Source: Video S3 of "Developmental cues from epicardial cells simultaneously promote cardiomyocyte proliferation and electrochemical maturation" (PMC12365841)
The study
The authors combine human induced pluripotent stem cell (hiPSC)-derived cardiomyocytes with hiPSC-derived epicardial cells, and with cells derived from them, in flat cultures and in 3D engineered heart tissues cast in fibrin gel, and test what this does to cardiomyocyte proliferation and maturation.

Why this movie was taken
It is one of five, one per tissue condition, showing calcium handling. If the identification is right, the tissue contains cardiomyocytes, epicardial cells and separately differentiated epicardial-derived fibroblasts, with TGF-β inhibitor for 9 days and then without. Tissues were assessed after about 29-31 days of culture. Single panel; the red signal is taken to be a calcium-sensitive dye (brighter when calcium rises). Scale bar 200 µm. The hiPSC line, frame interval and pacing rate are not stated for this movie.

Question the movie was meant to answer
Does calcium in this tissue change over time, and if so how, where and with what time course?

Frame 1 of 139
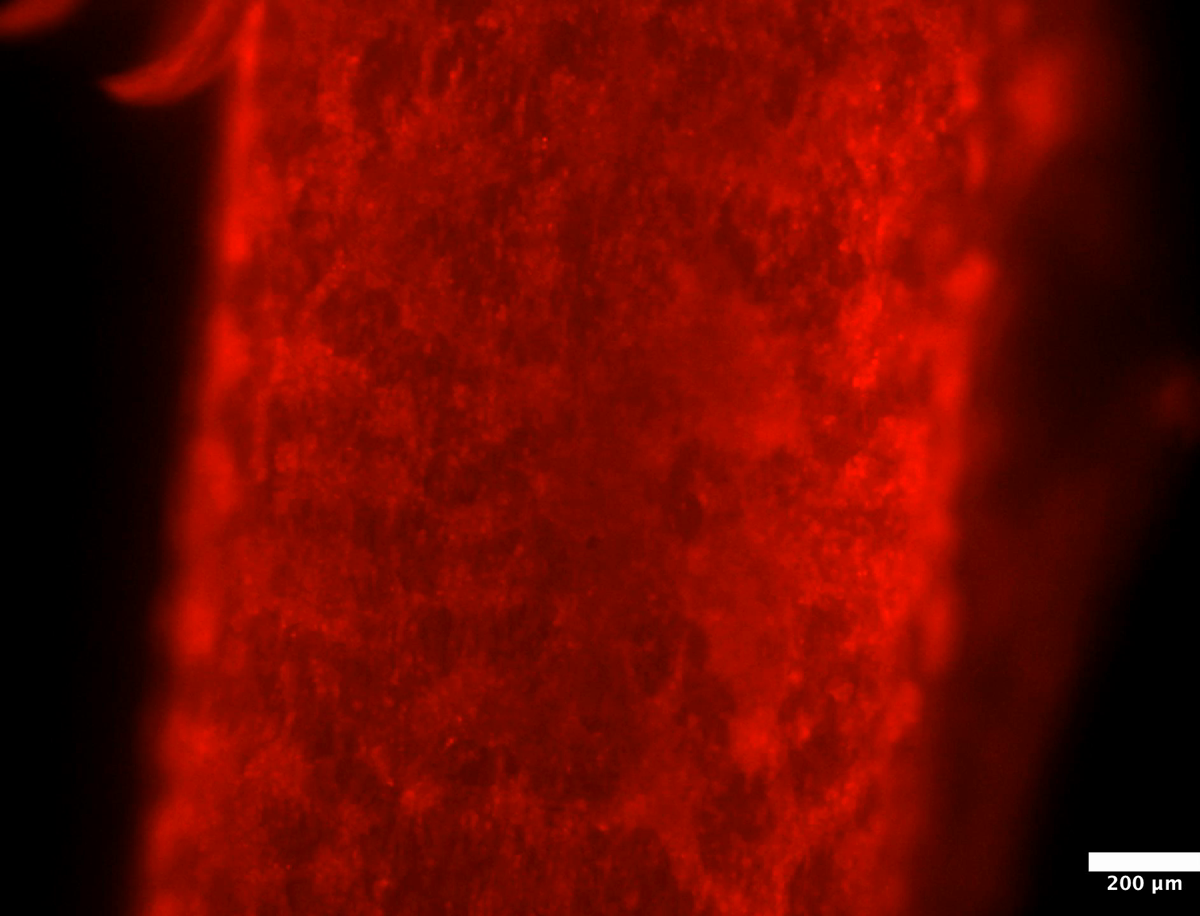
Heart muscle cells in this strip of engineered tissue should work as one electrical unit. In cardiomyocytes generally, an action potential opens L-type calcium channels, and the entering calcium triggers further release from the sarcoplasmic reticulum through ryanodine receptors. Calcium then binds troponin and the cell contracts, until SERCA and the sodium-calcium exchanger clear it and the cell relaxes. Gap junctions pass the excitation from cell to cell. If the identification is right, epicardial cells and epicardial-derived fibroblasts share the fibrin gel; they may shape matrix, coupling and maturation, but this dye cannot tell them from cardiomyocytes. The movie asks whether calcium cycles here, whether it does so in step across the tissue, and how fast it rises and falls.

Now the cells form a continuous, dense band more than a millimetre wide, with fine streaks along its long axis that suggest cells and matrix aligned under tension. Dye signal fills the whole band but unevenly, strongest along both margins and in patches near one side. Those differences may reflect cell density, tissue thickness, dye loading or focus rather than higher calcium. A single frame cannot show whether the cells are at rest or partway through a transient, so this is only the reference for later change.

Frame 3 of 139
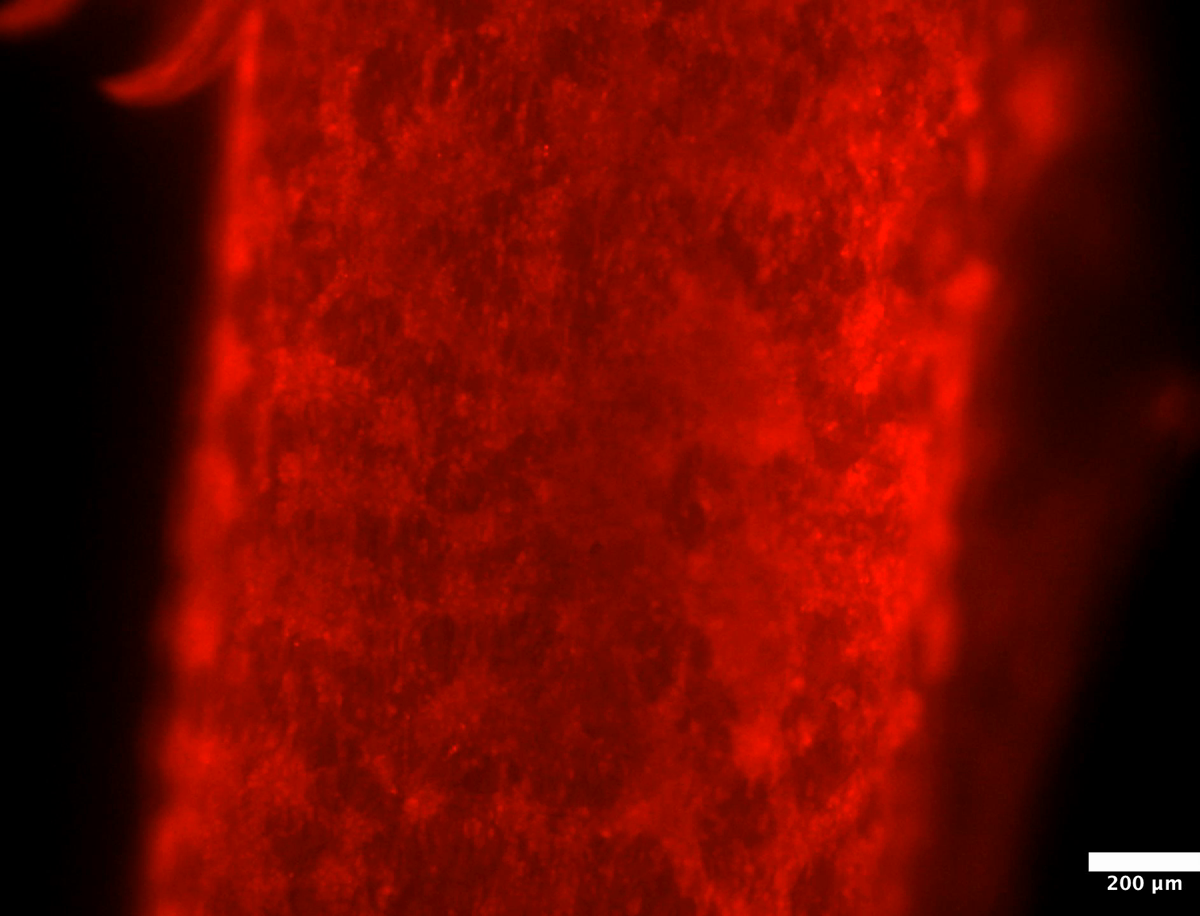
Cardiomyocytes across the tissue are probably in a beat: calcium has risen slightly and the tissue is being pulled along. Dye signal climbs about 5% from frame 1 to a high at frame 2 and is almost as high at frame 3. The rise is small but appears at both margins and in the interior together, with no travelling front, so frame 1 probably caught the last part of an upstroke. A brief change in illumination could look the same over so few frames.

Cells and matrix slide in one direction along the strip's long axis throughout, by about 17 µm beside one margin and 11 µm beside the other, brighter margin, but by nearly the same amount from end to end of the visible strip. The tissue is therefore not simply drifting: one side is drawn further than the other, while the visible length hardly shortens. Most of the slide is probably a pull from muscle or an attachment out of view.

In cardiac muscle generally, calcium rises before force. Motion that continues once the dye signal has levelled off fits developing contraction, though a full cycle is needed to show it. The patches of strong signal travel with the tissue, which fits differences in density, loading or focus rather than local calcium release.

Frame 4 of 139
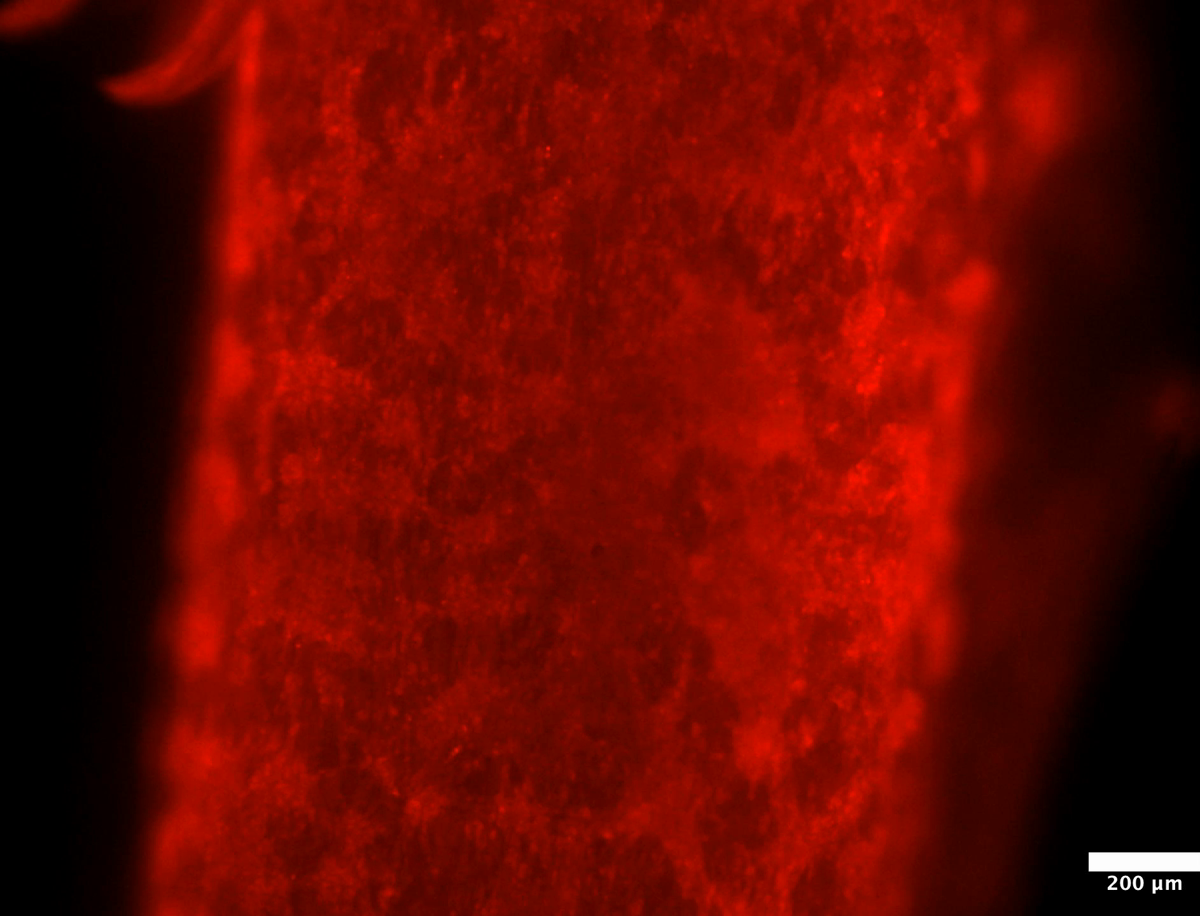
The tissue is probably near peak contraction while its cardiomyocytes have begun to clear calcium. Dye signal drops about 7% in one frame, in both margins and the interior together, with no travelling front and with the pattern of strong and weak patches kept. Meanwhile cells and matrix move only another 2-3 µm in the same direction along the strip, so the earlier slide is almost spent.

If the drop is calcium, SERCA and the sodium-calcium exchanger are probably removing it across the coupled tissue together. The dye peaked at frame 2 and the tissue kept moving until frame 4, which is the order expected when troponin activation and force trail calcium release. However, a one-frame dimming could also come from a change in illumination. Only a continued fall, followed by a renewed rise, would establish a calcium transient, and only a return slide would show that this is the turning point of a contraction.

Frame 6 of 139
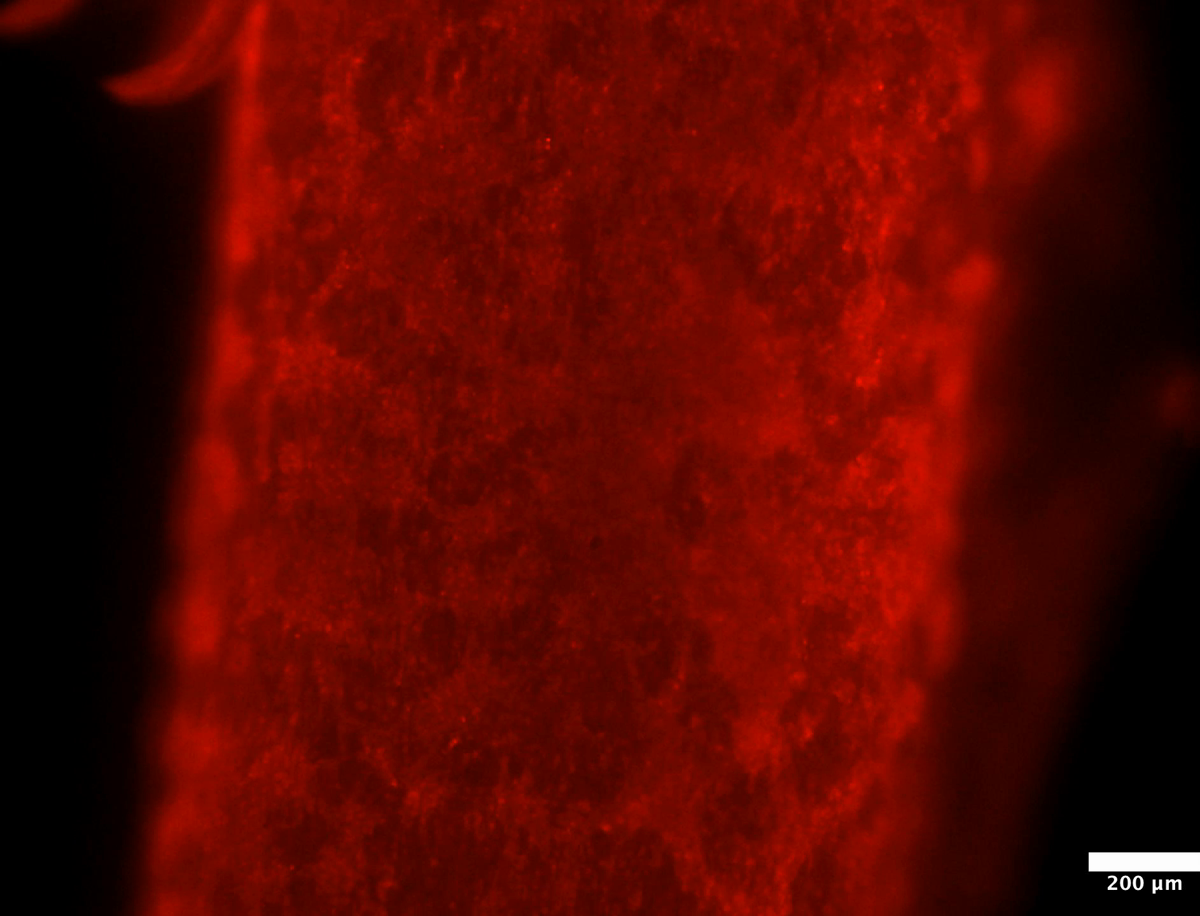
The tissue is relaxing as calcium keeps falling. The dimming that began by frame 4 continues through frames 5 and 6, by about 8% per frame, at both margins and through the interior without a visible front. The patch pattern is retained. That fits coupled cardiomyocytes clearing calcium together through SERCA and the sodium-calcium exchanger. The continued fall makes one-frame flicker less likely, but falling illumination or bleaching could also dim everything alike, and only a renewed rise would settle it.

Cells and matrix now slide back the way they came, about 19 µm beside one margin and 13 µm beside the brighter margin, and end within a few micrometres of their frame 1 positions along the strip. The near-stop at frame 4 was therefore a turning point. The outward slide was most likely contraction and this return relaxation, because the tissue reverses only after the dye has begun to fall. A passive pull from muscle out of view could still carry much of the movement, since the whole visible length slides back by nearly the same amount.

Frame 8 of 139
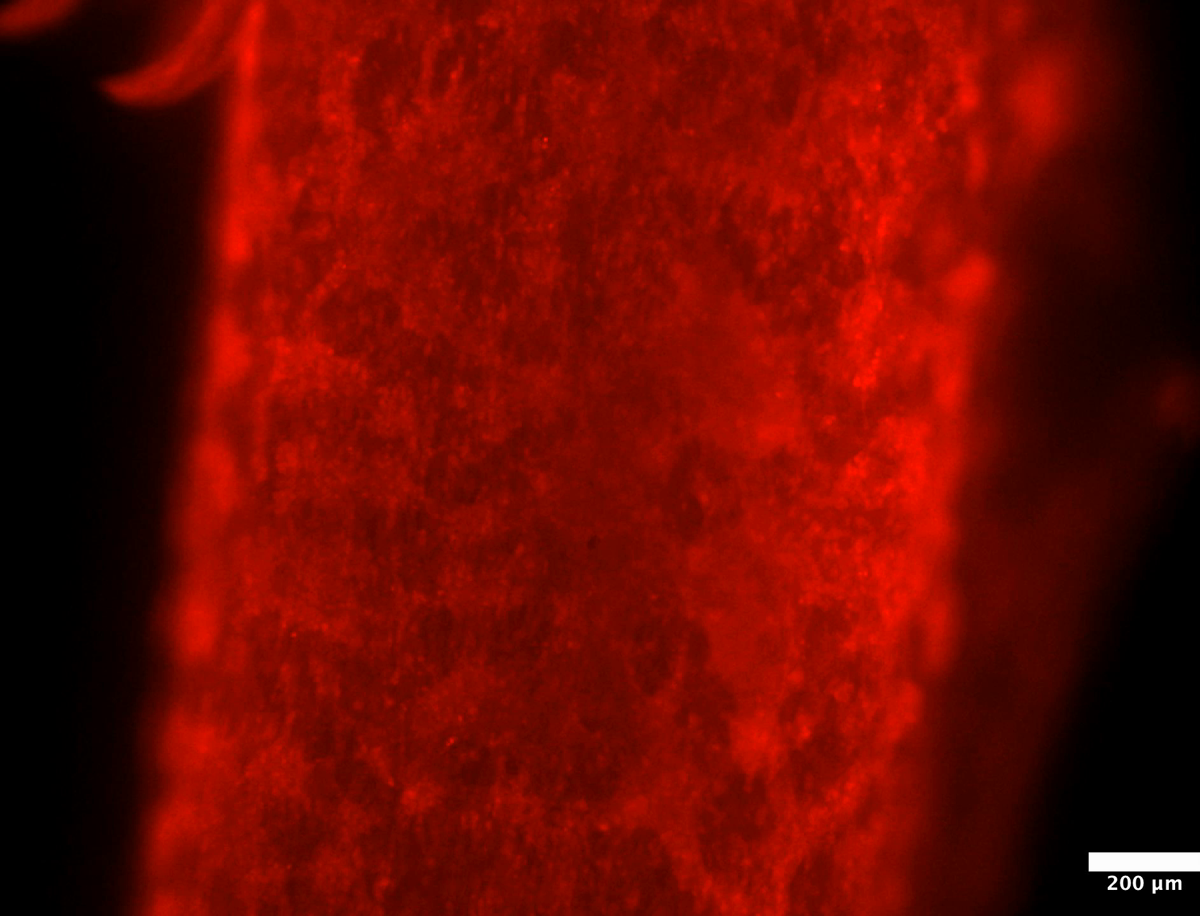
Cardiomyocytes across the tissue are probably starting a new beat. Dye signal rises by about 11% at frame 7 and as much again by frame 8, in both margins and the interior together, with no travelling front at this frame rate. This fits an action potential spreading through coupled cells faster than the frames can resolve, opening L-type channels and triggering sarcoplasmic reticulum release. The reversal rules out bleaching as the sole cause of the earlier fall, which was probably the previous transient's decay. The low at frame 6 lasts a single frame, so calcium seems to rise again with no resting pause. Brighter illumination is still possible, but small bright specks brighten less than the cells around them, which favours a calcium rise over uniform scaling.

Cells finish sliding back along the strip at frame 7, a few micrometres beyond frame 6, and have only just turned round by frame 8, with a sideways shift of about 5-10 µm as the main net movement. The tissue thus goes on relaxing after calcium has turned upward. Calcium leading motion is what excitation-contraction coupling predicts, so larger shortening may follow.

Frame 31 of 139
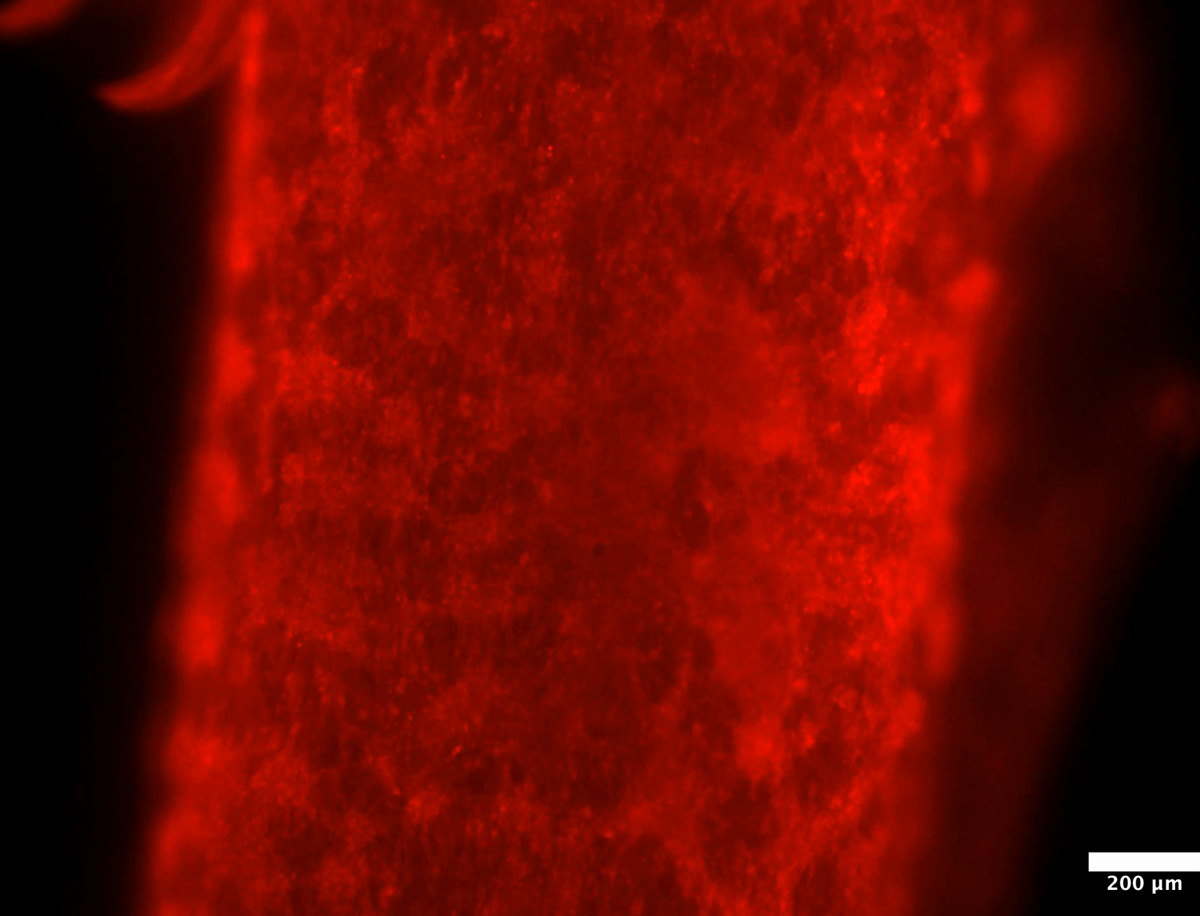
Cardiomyocytes across the tissue are cycling calcium repeatedly and together, which confirms the beat suspected at frame 8. Dye signal falls from a high at frame 23 to a low at frame 27, climbs to a peak at frame 30 and begins to ease by frame 31, so one cycle lasts about seven frames. Margins and interior follow the same course without a resolvable front, as expected of gap-junction-coupled cells. The fall takes about four frames and the rise about three. Cardiac transients generally rise faster than they decay, and this one leans that way, but sampling is too coarse to give SERCA speed. The low is a sharp turn rather than a flat rest, so each beat begins before calcium has settled.

The cells move with each cycle, and by frame 31 they sit roughly 13-19 µm along the long axis from frame 8, just as calcium passes its peak. Force lagging calcium would explain this, and it matches the order seen in the first beat, where the dye peaked at frame 2 and the tissue at frame 4.

The patch pattern is unchanged and successive peaks are similar, so the rhythm looks stable; whether pacing drives it is unknown.

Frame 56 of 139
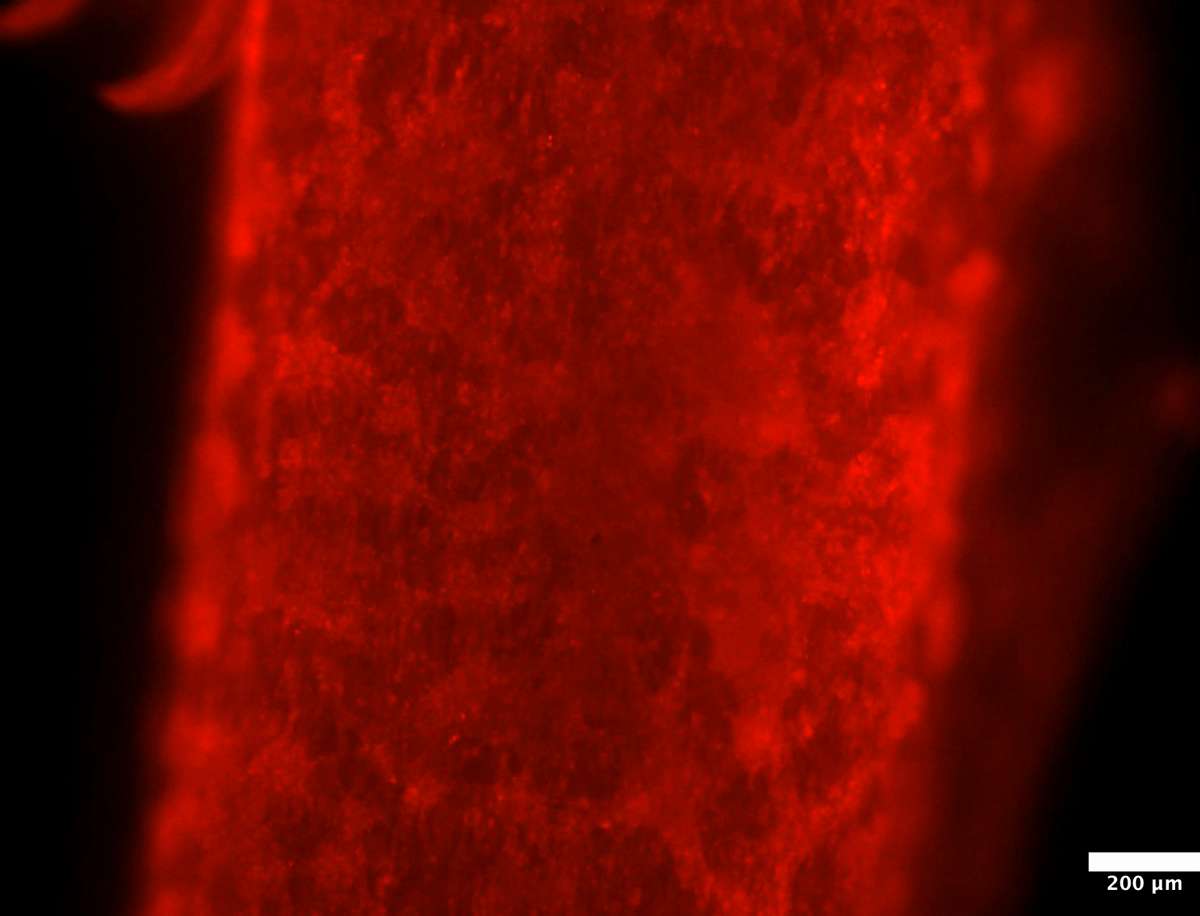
Cardiomyocytes throughout the strip keep cycling calcium in step, with no sign of tiring or loss of synchrony. In the latest beat, dye signal peaks near frame 51, falls to its low at frame 54 and is climbing again by frame 56. Taken with the peak near frame 30 and the low at frame 27, this gives a steady period of about seven frames. Margins and interior still brighten and dim together, and the patch pattern is unchanged, which supports stable dye loading or cell density rather than local differences in beating. Such regularity could come from an intrinsic pacemaker or from pacing; this movie cannot say which.

Cells now lie about 20 µm along the long axis from their frame 31 position, although the dye is nearly as bright. The tissue was still shortened just after that earlier calcium peak, whereas here calcium is rising and the tissue is near its relaxed position. This strengthens the case that calcium leads force, as excitation-contraction coupling predicts.

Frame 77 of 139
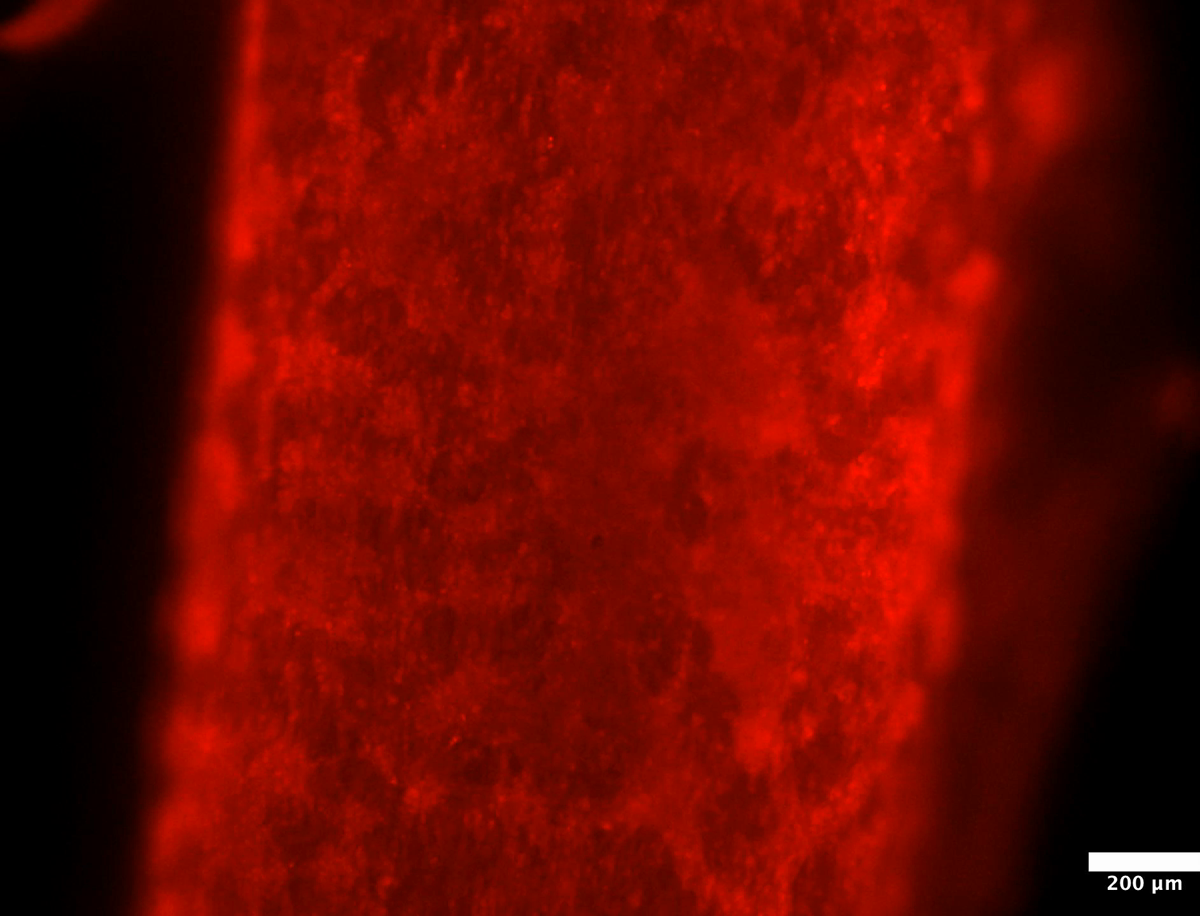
Cardiomyocytes keep calcium cycling locked to the same rhythm, and the strip shows no sign of fatigue. In the latest beat, dye signal peaks near frame 71, falls to a low at frame 75 and is climbing again at frame 77. The lows at frames 27, 54 and 75 give a period just under seven frames. Both margins and the interior still change together without a resolvable front. At matching points in the beat, two frames after a low, frames 56 and 77 have similar brightness and nearly the same cell positions. Calcium cycling and mechanical recovery are therefore reproducible, without obvious bleaching or lasting deformation.

The fall takes about four frames, and the rise, still incomplete, has lasted two. That fits clearance by SERCA and the sodium-calcium exchanger being a little slower than release, as at frame 31, although one-frame sampling leaves the size of the difference uncertain.

A loose dye-bearing strand beside one margin comes away without interrupting the beat. It slips roughly 40 µm along the strip between frames 70 and 71, while the tissue beneath moves about 10 µm, blurs over the next frames, then swings outward and is gone from its place at frame 76. It is probably not needed for conduction. The adjoining margin looks dimmer from then on, most likely because the strand's blurred light no longer overlies it rather than because those cells hold less calcium.

